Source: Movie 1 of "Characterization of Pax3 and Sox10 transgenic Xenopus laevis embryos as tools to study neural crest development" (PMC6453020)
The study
The authors make and characterise two transgenic Xenopus laevis lines, in which upstream sequence of pax3 or sox10 drives green fluorescent protein (GFP), and compare GFP with the expression of the endogenous genes.

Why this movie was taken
It is part of the description of the stable Sox10-GFP line. A 5.1 kb sequence upstream of sox10, a gene chosen because it was already known to be strongly expressed during neural crest migration, drives GFP. A living, otherwise untreated embryo, placed in 1/3 MMR medium at stage 21, was filmed with a Leica M205 FA stereo fluorescence microscope, one image every 6 min for 12 h. Single greyscale panel; brighter areas within the dark embryo are presumably GFP, and the surroundings appear white. No clock, scale bar or labels are visible in the frames supplied, and the orientation is not stated. The file has 202 frames, about 153 distinct, more than 12 h at 6 min would give, so the time per frame is uncertain.

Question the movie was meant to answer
Where is GFP signal visible in the living embryo, and does its position, shape or brightness change over time?

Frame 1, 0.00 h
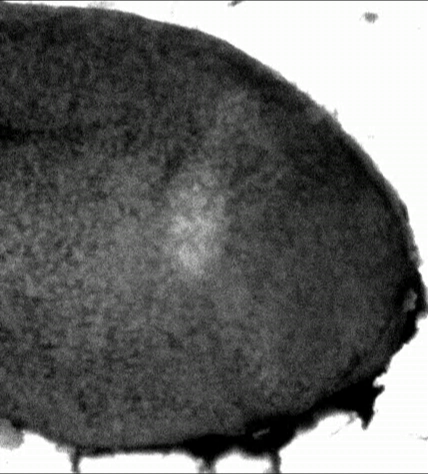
Cranial neural crest cells form at the border of the neural plate, leave the dorsal neural tube as it closes, and travel under the head ectoderm in separate streams toward the pharyngeal arches. There, work in Xenopus and other vertebrates shows, they give rise to cartilage, glia, neurons of the cranial ganglia and pigment cells. Sox10 is a SoxE transcription factor that supports crest survival, migration and glial and pigment fates; the otic placode also expresses it. In this line, 5.1 kb of upstream sequence drives GFP, so the movie tests where that sequence is active in an undisturbed embryo. GFP takes time to mature and persists, so it marks a cell's recent history as well as its current transcription.

At about stage 21, the reporter is already on but weak. One flank patch with a mottled texture stands out, and a fainter band continues from it toward the presumed dorsal side, an arrangement consistent with crest already extending ventrally from the neural tube. I take the blunt end as the head, seen from the side, but orientation is unstated. An otic contribution is possible, and separate streams cannot yet be distinguished. The diffuse flank glow is probably yolk autofluorescence rather than GFP.

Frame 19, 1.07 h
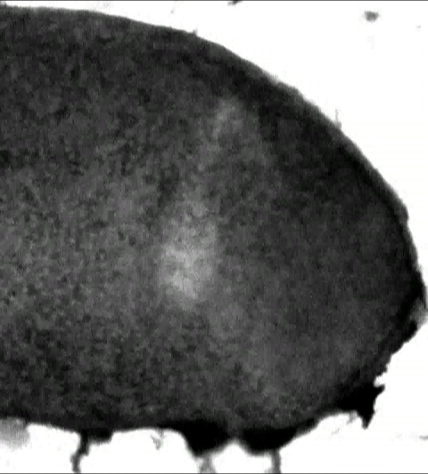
The Sox10-GFP domain lies farther ventrally after an hour, as expected if cranial crest is advancing under the head ectoderm, but much of this displacement may belong to the whole embryo. The bright patch shifts toward the belly mainly during the first half of the interval, then slows, while the tip of its dorsal band moves less than half as far and now tapers up toward the presumed dorsal midline. That lengthening fits a crest population still linked to its dorsal source. However, the dark crease along the trunk moves ventrally by about the same distance as the patch, so the embryo is probably rolling slightly or changing shape, which would carry mid-flank tissue farther than tissue near the back. Migration speed cannot be read from this shift.

The patch is no clearly brighter, but the dorsal tip gains signal over the surrounding head, so GFP may be building up there, or the roll may simply be turning it into better view. A fainter limb now diverges anteriorly from the dorsal tip; it could be a second crest stream, or merely the border of the darker head tissue, perhaps overlying the eye.

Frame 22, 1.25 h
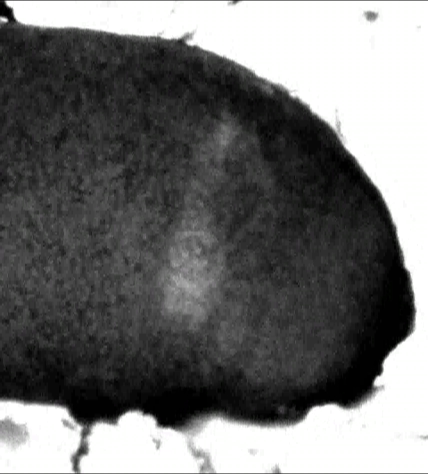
The whole embryo moves abruptly here, so the sudden ventral step of the Sox10-GFP domain is not crest migration. A small shift at 1.19 h is followed by a much larger one at 1.25 h: the bright patch and the dorsal tip of its band drop together, while the back flattens, the snout becomes blunter and the dark ventral margin widens. The loose debris in the dish stays still, so the embryo itself moved. Migrating crest would advance relative to its dorsal source, whereas here source and front move as one, as expected if the body rolls or bends. Beating cilia on the epidermis, which can rotate Xenopus embryos at about these stages, or slippage of the elongating body could be responsible; neither is visible.

The patch is no brighter and stays connected to its band, so the reporter pattern is essentially preserved. In the new view the patch looks longer, with a faint ring-like texture dorsally. This might reflect the otic placode, but one changed viewing angle is weak evidence. A faint strip is now visible just anterior and ventral to the patch; it could be a weaker crest stream, though head glow could also produce it.

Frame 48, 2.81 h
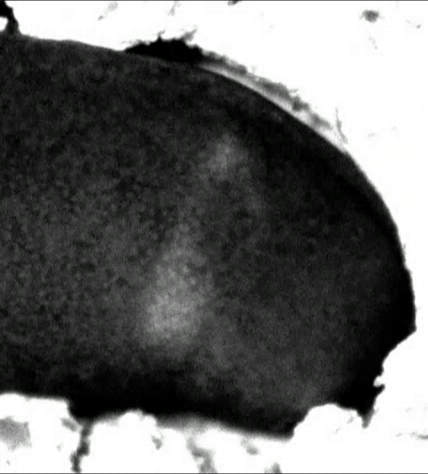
The Sox10-GFP domain holds together while the embryo keeps settling slowly, so this interval gives little clear evidence of crest advance. Patch and dorsal tip both sink ventrally by a similar amount, gradually rather than in one jump, and the distance between them hardly changes. The back sinks too, opening a bright gap beneath material that stays behind along its dorsal contour, which points to a slow roll or reshaping of the body.

Within the domain, the dorsal tip becomes a more distinct, rounded spot, yet the band joining it to the patch persists: it dims with the flank and head but stands out from its surroundings about as much as before. Crest cells therefore have not visibly left the middle. The ventral patch drifts slightly toward the trunk and becomes more diffuse, without a rise in reporter output. The general dimming is probably falling background light rather than lost GFP. The ring-like texture has gone, so the otic suggestion drawn from it loses support. The anterior limb and the faint strip ahead of the patch are both still present, so the reporter outlines more than one branch.

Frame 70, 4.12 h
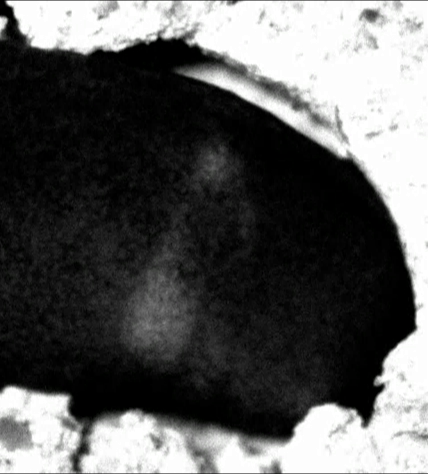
The Sox10-GFP cells now appear to outline a dark, rounded region of the head. The anterior limb stands out as a thin arc curving ventrally from the dorsal spot, while the older band borders the opposite side; the arc itself is no brighter, but the tissue around it has darkened. In Xenopus, anterior cranial crest is known to pass around the eye, so the region could be the eye rudiment. However, it spans only about a fifth of the head's depth and its arc lies roughly half a head depth behind the snout, small and far back for an eye, so tissue between two crest groups or a forming ganglion is at least as likely.

The ventral patch broadens slightly into a rounder mass, as expected if crest cells are gathering or spreading near the arches, and the faint strip ahead of it persists. Patch and dorsal spot drift together trunkward and slightly ventrally, with nearly constant spacing, while the back keeps sinking. Body reshaping or rolling therefore explains most of the displacement. The patch loses only about as much light as the flank and head, so its signal above background falls little, which does not show Sox10 reporter activity being switched off; bleaching, focus or display scaling could contribute.

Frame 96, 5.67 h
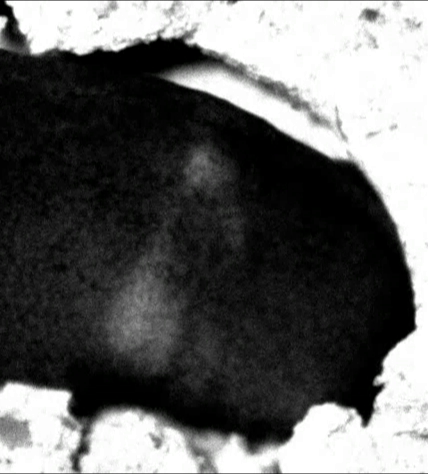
The Sox10-GFP cells largely keep their arrangement while the head tissue carrying them is displaced trunkward, so most of this movement is probably growth or reshaping rather than crest migration. Ventral patch, dorsal spot and anterior arc all creep the same way, slowly and without a jump, while the snout outline stays almost fixed and the back sinks further. Axial elongation with the snout held against its surroundings could push the tissue back like this; a continuing slow roll is an alternative. The patch moves slightly farther than the dorsal spot, which would fit a little true crest spreading, but the difference is small.

The dorsal spot brightens by about a third above the head background, mostly in the second half of the interval, against about 15% for the patch. The arc also gains contrast. That may reflect local GFP accumulation or cells gathering there, though focus could contribute. The spot's place above the patch would suit the otic placode, which in Xenopus is present by stage 21 and starts invaginating at stage 22/23 [PMC8488300]. A faint strip stays separate in front of the patch, moving with it, so it may be a weaker, more anterior crest stream.

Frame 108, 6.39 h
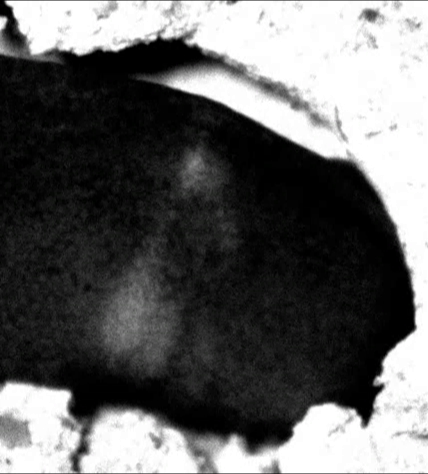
The Sox10-GFP population mostly holds its arrangement over this interval, while the tissue carrying it continues its slow creep toward the trunk. The dorsal spot, the arc and the ventral patch all shift by similar amounts, gradually and without a jump. The back sinks further from the material above it and the snout stays put. Elongation against a held snout, or continued slow rolling, explains this better than active crest migration. Because the patch no longer outpaces the spot, the small extra spreading I suggested earlier loses support.

The dorsal spot tapers slightly toward the back and keeps brightening, by about 15% above the head, while the patch does not. A gain confined to one site favours GFP accumulating or cells gathering there over a general change in light, although focus remains possible. The arc persists at about the same contrast. The patch is still one mass, with only a hint of a narrower anterior part, and the faint strip ahead of it remains separate, so at most two ventral crest groups can be distinguished.

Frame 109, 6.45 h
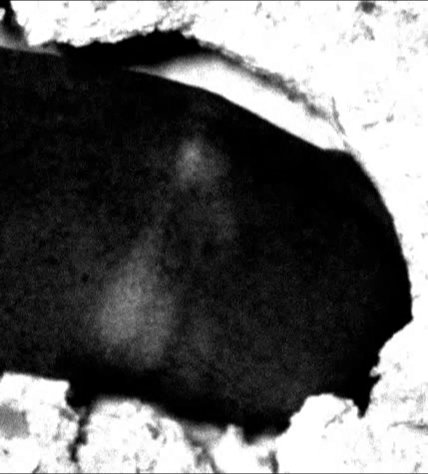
The Sox10-GFP cells do not visibly change their arrangement in this single step. The ventral patch, dorsal spot, faint arc, back and snout all jump dorsally together by about the same small amount. The surrounding substrate and its debris jump with them, so the dish or field of view moved, not the crest or the embryo. This differs from the jump at 1.25 h, when the embryo's outline also changed.

The spacing between spot and patch is preserved, as expected over a few minutes, because crest migration would need longer to shift the domain visibly at this magnification. The patch and nearby flank look marginally dimmer, which is too slight and too general to indicate reduced reporter activity. The patch and the fainter strip ahead of it keep their separation, and later displacements have to be judged against the substrate.

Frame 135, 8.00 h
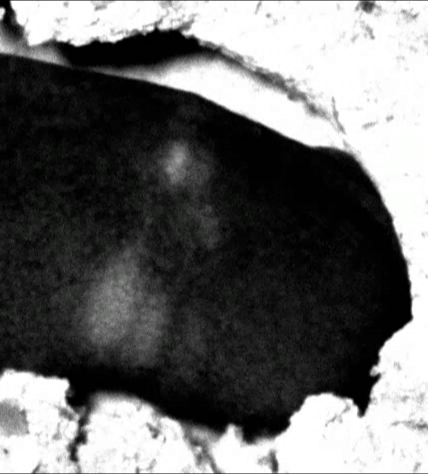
The Sox10-GFP cells in the ventral patch are beginning to look like two groups: a dim cleft, barely hinted at earlier, deepens gradually and by the end separates a larger trunkward lobe from a narrower anterior one. With the faint strip still ahead of them, this makes three ventral domains, a reasonable sign of crest streams probably entering neighbouring pharyngeal arches, whose pouches are thought to keep the streams apart. The trunkward lobe moves with the dorsal spot while the narrow lobe lags, so the patch widens rather than simply being carried. The substrate stays still, so the trunkward creep and the sinking back belong to the embryo.

The dorsal spot becomes brighter and more compact, overtaking the ventral patch at about 7.1 h to become the brightest site, while its surroundings hardly brighten. That favours local GFP build-up or cell clustering, although focus could contribute. Its position above the presumed arches continues to suit the otic placode; a condensing cranial ganglion is an alternative. The anterior arc remains, now as a short, isolated streak. A very faint trail is appearing dorsal to the spot, perhaps crest or neural tube nearer the midline.

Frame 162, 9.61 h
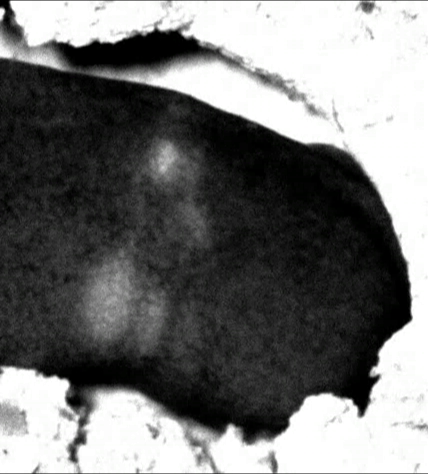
The Sox10-GFP cells in the ventral patch now form two clearer lobes, strengthening the case for separate crest streams. The cleft persists and sharpens gradually: the larger lobe edges trunkward while the narrower one stays almost in place. Tissue between neighbouring arches, probably forming pouches, could be holding them apart. Neither lobe advances ventrally. The faint strip anterior to them also persists as a separate, weaker domain; Xenopus hindbrain crest is known to form mandibular, hyoid and two branchial streams [PMC4291570], so strip, narrow lobe and large lobe may be successive streams, which is a guess from position.

The dorsal spot and the arc creep trunkward farther than the lobes, so the spot no longer travels with the trunkward lobe as it did up to 8.00 h. Meanwhile the back sinks slightly and then levels off, and the belly margin rises slightly against a still substrate, which favours a lengthening, slimming body over simple rolling, with dorsal tissue shifting most.

The spot stays compact and brightens by about a fifth above the head, more than the lobes do, although flank and head brighten too. The arc brightens as well, and the faint trail from the spot toward the back becomes clearer. Otic placode and cranial ganglion both remain possible for the spot.

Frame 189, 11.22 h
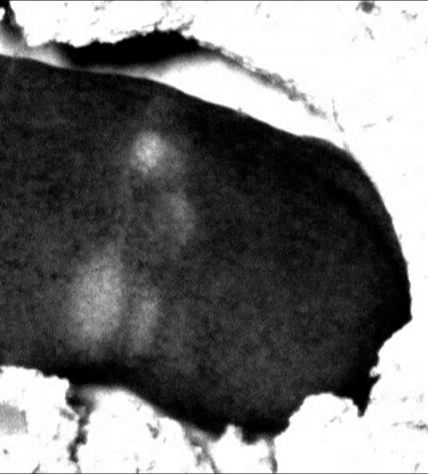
The Sox10-GFP cells of the two ventral lobes become more sharply divided. The larger lobe creeps trunkward about one and a half times as far as the narrow one, and the strip between them becomes straighter and darker rather than wider. That supports distinct crest streams, probably with arch or pouch tissue between them. The fainter strip ahead of the narrow lobe creeps with it, as a third, weaker stream would. Because neither lobe clearly extends ventrally, uneven growth of the head may be spacing them out as much as active migration does.

The dorsal spot and the arc move farthest, gradually, and the spot rounds up and widens slightly while staying the brightest site. A compact, rounded domain above the presumed arches suits an otic placode closing into a vesicle, which in Xenopus separates from the ectoderm by stage 28 [PMC8488300], though no lumen is visible and a ganglion remains possible. The trail from the spot toward the back strengthens, perhaps crest or neural tube near the midline. The arc broadens into a crescent bulging toward the snout with faint glow behind it. Signal now inside the rounded area it bounds makes crest skirting an eye less likely; a condensing ganglion or another crest stream is possible.

The back rises slightly instead of sinking, so continued slimming is not supported here.

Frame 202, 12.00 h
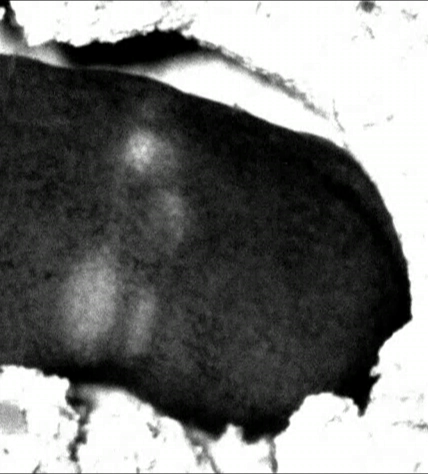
The Sox10-GFP cells keep their final pattern, a dorsal spot with a thin trail toward the back, a crescent, two ventral lobes and a fainter strip ahead of them, while the tissue carrying them creeps steadily trunkward. Spot, crescent and larger lobe now move by similar amounts, but the narrow lobe barely moves, so the dark strip between the lobes widens slightly. That still fits crest streams held apart by arch or pouch tissue. A small bump on the back also slides trunkward, so body elongation or reshaping probably supplies much of the motion, and neither lobe clearly extends ventrally.

The spot remains compact and brightest without a clear rise in GFP, with a faint shoulder toward the snout. Otic vesicle still suits it, but no lumen resolves. It lies above the narrow lobe, with the large lobe farther trunkward; because an anterior branchial crest stream is known to pass behind the otic vesicle in Xenopus [PMC4291570], the large lobe may be branchial and the narrow one hyoid, but this is only inferred from position. The crescent again bounds a dimly glowing, rounded area; a forming ganglion or another crest group is plausible. Reporter expression has thus become regionally separated over the movie, though cell identities need markers.

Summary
Cranial neural crest cells leave the closing neural tube and travel under the ectoderm toward the pharyngeal arches; Sox10 supports crest and is also expressed in the otic placode. At 0.00 h the reporter was already active in a lateral head patch with a faint dorsal band. An abrupt whole-embryo shift at about 1.25 h moved the domain ventrally, so that step was not migration. By 2.81 h the band ended in a distinct dorsal spot, an anterior arc was present, and a faint strip lay ahead of the patch. The spot brightened steadily and overtook the patch at about 7.1 h. The patch began to divide by 8.00 h, and by 12.00 h two lobes flanked a dark strip, with the fainter strip still ahead of them, while the spot was compact, the arc a crescent, and a faint trail ran from the spot toward the back. The lobes and strip probably are crest streams separated by arch or pouch tissue; the spot may be otic placode or vesicle. The tissue crept trunkward while the snout stayed put, so elongation or reshaping probably contributed much of the motion. Times are nominal.

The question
Partly answered. GFP-like signal is visible on the side of the presumed head, and its pattern clearly changes: one patch with a faint band (0.00 h) becomes a spot, band, arc and patch with a weak strip ahead of it (2.81 h), then a cleft patch (8.00 h), and finally spot, crescent, two lobes and the weak strip (12.00 h). Position also changes, but embryo and field movements prevent a reading of crest migration speed. Above the head background, the spot rises about fivefold over the movie, while the ventral patch dips slightly and recovers to about a fifth above its start. The general dimming and later brightening are mostly shared background, but unknown display scaling makes absolute values uncertain. No distinct trunk signal is resolved in the cropped view. Single cells and cell identities are not resolved, and autofluorescence lacks a control.

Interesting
The dorsal spot overtakes the ventral domain as the brightest site at about 7.1 h, after brightening through most of the movie. Otic cells may sustain the reporter more strongly, or cells may condense there; rolling into view or focus could contribute. I am fairly sure of the change, less of its cause. Confocal imaging with pax8 and sox10 in situ hybridisation, plus a short-lived GFP, could separate these explanations.

The ventral patch splits into unequal lobes, the larger moving trunkward while the narrower lags (8.00 to 12.00 h), beside a weaker strip that was separate much earlier. Pouch growth could divide a continuous crest population, or pre-existing streams could simply become visible. I am fairly sure of the split, unsure of its mechanism. Photoconverted crest tracked with labelled pouch endoderm would test it.

The arc becomes a crescent around a dimly glowing area by 12.00 h. A ganglion may be condensing there, with glial precursors retaining the reporter, or another crest group may be passing; I am unsure. Sections stained for GFP, a neuronal marker and a glial marker, with lineage tracing, could decide.

